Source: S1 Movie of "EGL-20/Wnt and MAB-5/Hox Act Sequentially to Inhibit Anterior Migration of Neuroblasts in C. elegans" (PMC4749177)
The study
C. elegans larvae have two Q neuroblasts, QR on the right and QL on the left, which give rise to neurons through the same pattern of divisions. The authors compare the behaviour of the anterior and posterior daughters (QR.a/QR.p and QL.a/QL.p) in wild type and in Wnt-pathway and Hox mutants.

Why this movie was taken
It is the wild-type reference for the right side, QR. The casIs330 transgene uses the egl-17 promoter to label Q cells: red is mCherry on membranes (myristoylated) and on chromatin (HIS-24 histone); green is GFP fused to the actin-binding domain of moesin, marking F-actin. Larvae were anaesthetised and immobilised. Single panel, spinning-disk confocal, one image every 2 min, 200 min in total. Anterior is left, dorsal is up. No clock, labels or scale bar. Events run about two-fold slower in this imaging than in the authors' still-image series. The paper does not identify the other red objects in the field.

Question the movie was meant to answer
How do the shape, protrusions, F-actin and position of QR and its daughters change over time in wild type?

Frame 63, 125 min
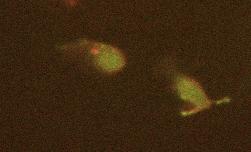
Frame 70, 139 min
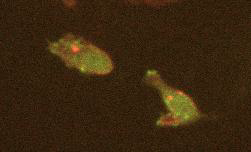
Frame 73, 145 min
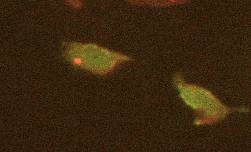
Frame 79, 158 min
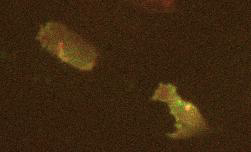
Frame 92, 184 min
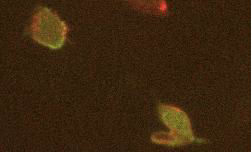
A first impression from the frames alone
QR.p's ventral and posterior processes leave from the same base and often lie nearly in one line, as if on a longitudinal track. Seen: from about 119 min QR.p keeps a process that starts at its posterior-ventral base and folds back to point anteriorly. A thinner, beaded posterior process leaves from nearly the same place. At 147, 170 and especially 200 min the two form an almost straight line, with the cell body perched above them. The line recurs for about 80 min despite shape changes. Established: Q cells move between epidermis and basement membrane, and cells often extend along linear guides. Inference: QR.p may be gripping a cell border, a basement-membrane ridge or a nerve, with two opposed protrusions separate from its dorsal migratory front; an early neurite-like polarity is also possible. The notes call QR.p multipolar but do not explain this shared origin and alignment.

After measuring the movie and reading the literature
Migrating neuroblast's two rear processes roughly line up
In one worm, a migrating neuroblast keeps a ventral, forward-pointing protrusion and a thin backward spike that leave its rear corner roughly in line, but their angles do not vary together, how clearly the spike shows depends on focus, and nothing shows that the cell is gripping a track.

The decisive test of a track, a z-stack with junction, basement-membrane or nerve markers in several animals, cannot be run here. Everything below concerns one QR.p cell.

From about two hours into the movie, QR.p carries a ventral protrusion that points forward and a thin, beaded one that points backward, both from its posterior-ventral corner and in both colours. They are roughly collinear. Against the cell's lower margin, 34 of 38 traced frames lie within 15 degrees. That fit partly builds in the result, because the margin includes the cell's underside. Using only the ventral ridge separated from the body, 27 of 38 frames lie within 15 degrees and 36 of 38 within 20. By this fairer fit the two directions do not vary together (rho 0.17, p=0.30), which counts against one shared line; by the biased fit they do weakly (0.37).

Part of what recurs is focus. The posterior spike is bright when QR.p's dorsal front is blurred (rho -0.58 after removing slow trends). It is also bright when QR.a, a separate cell, is blurred (-0.53). So the movie's image plane wanders in depth, and the spike is seen best away from the plane of the migratory fronts. An earlier, badly placed focus measure had shown little of this.

The ventral element is not always a narrow process. In frames 86-88 and 91-93 it is a broad membrane-rich sheet with an actin-bright rim, like a second lamellipodium. I first took the thin form to be the sheet cut by the focal plane. Its thinness does go with spike brightness (-0.60), but not with QR.a's sharpness (0.13 to 0.15, not significant). Real changes of shape are equally possible.

The best reading is therefore ordinary: a split front plus a thin trailing or filopodial process, spread along the body axis. A guide is neither shown nor excluded. Relative to a bright spot in frames 88-100, the base wanders up to 35 pixels along the body and 17 across, but body flexing cannot be removed. A retraction fibre remains possible for the spike: its length rises slightly with time, though length depends on brightness. Early neurite polarity is unlikely, because QR.p must still divide.

S2 follows QL and shows no such pair, but is not a matched test. The paper describes only anterior lamellipodia; its Figure 3A pictures both rear structures, unmarked. Figures 2, 4, 5 and 6 add nothing decisive. What is left as new is a measured but ordinary shape in one cell.

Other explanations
1) Longitudinal guide (cell border, basement-membrane ridge, muscle edge or nerve): about 12%. For: near-horizontal direction for about 80 min; 36 of 38 frames within 20 deg. Against: the two angles do not covary by the less biased fit (rho 0.17, p=0.30); no structure is visible; relative to a red spot in frames 88-100 the base ranges 31-66 px along and 120-137 px across the body. The last point cannot exclude sliding on a line, since the worm flexes.
2) Retraction fibre, for the posterior spike alone: about 15%, compatible with the best reading. For: rear position, thin, and traced length rises modestly with time (rho 0.41, p=0.01). Against: traced length also depends on brightness (rho 0.40, p=0.013), so growth is not secure, and length fluctuates about 9-23 px.
3) Early neurite-like bipolarity: about 7%. For: thin beaded spike. Against: QR.p has still to divide before neurons form (lineage); the ventral element can be a sheet. No microtubule marker.
4) Noise, compression or cropping: under 3% (both channels, consecutive frames).
The remainder is unassigned.

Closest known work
NEAREST, opened: PMC4749177 (this paper). Same cell and movie, anterior lamellipodia described, rear pair pictured but unmentioned. Left as new: only the description and measurement of rough alignment in one cell.
PMC8006237 (opened, passages): Q cells migrate beneath hypodermis on a basement membrane, and an anterior-posterior matrix pattern is proposed. Same idea of an oriented substrate; differs in concerning initial Q direction.
PMC7181193 (opened, passages): seam-cell junction processes give a ventral route to seam daughters; other cells, other direction.
PMC4528313 (opened, passages): anterior polarity of QR descendants; no rear processes.
PMC12533845, PMC13581211 (opened, passages): QL.a/QL.ap protrusions and migration; other cells.
PMC12956130 (opened, passages): lineage and transcriptomics; no morphology of this pair.
PMC4589889 (abstract opening only): adhesive fingers at leading edges, general.
Key Q-cell imaging papers cited by these were not among my search results, so absence from print is not established.

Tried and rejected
Automatic segmentation of the posterior process gave meaningless angles; replaced by ridge tracing. First focus measures went partly against my reading: a poorly placed front box gave front brightness rho +0.28 (p=0.07) raw and +0.18 detrended, front sharpness -0.45 raw but only -0.25 (p=0.11) detrended; an earlier front-brightness score was contaminated by body glow and correlated positively, +0.52. Replaced by a sector anchored at the rear corner and then by the independent cell QR.a. The margin-based alignment was partly built in, so it was repeated on the separated ridge only, and agreement fell from 34 to 27 of 38 within 15 deg. My first claim that sectioning explains the ventral line was weakened: QR.a sharpness does not predict ventral width. My earlier statement that spike length does not grow was also too strong (rho 0.41, confounded by brightness).

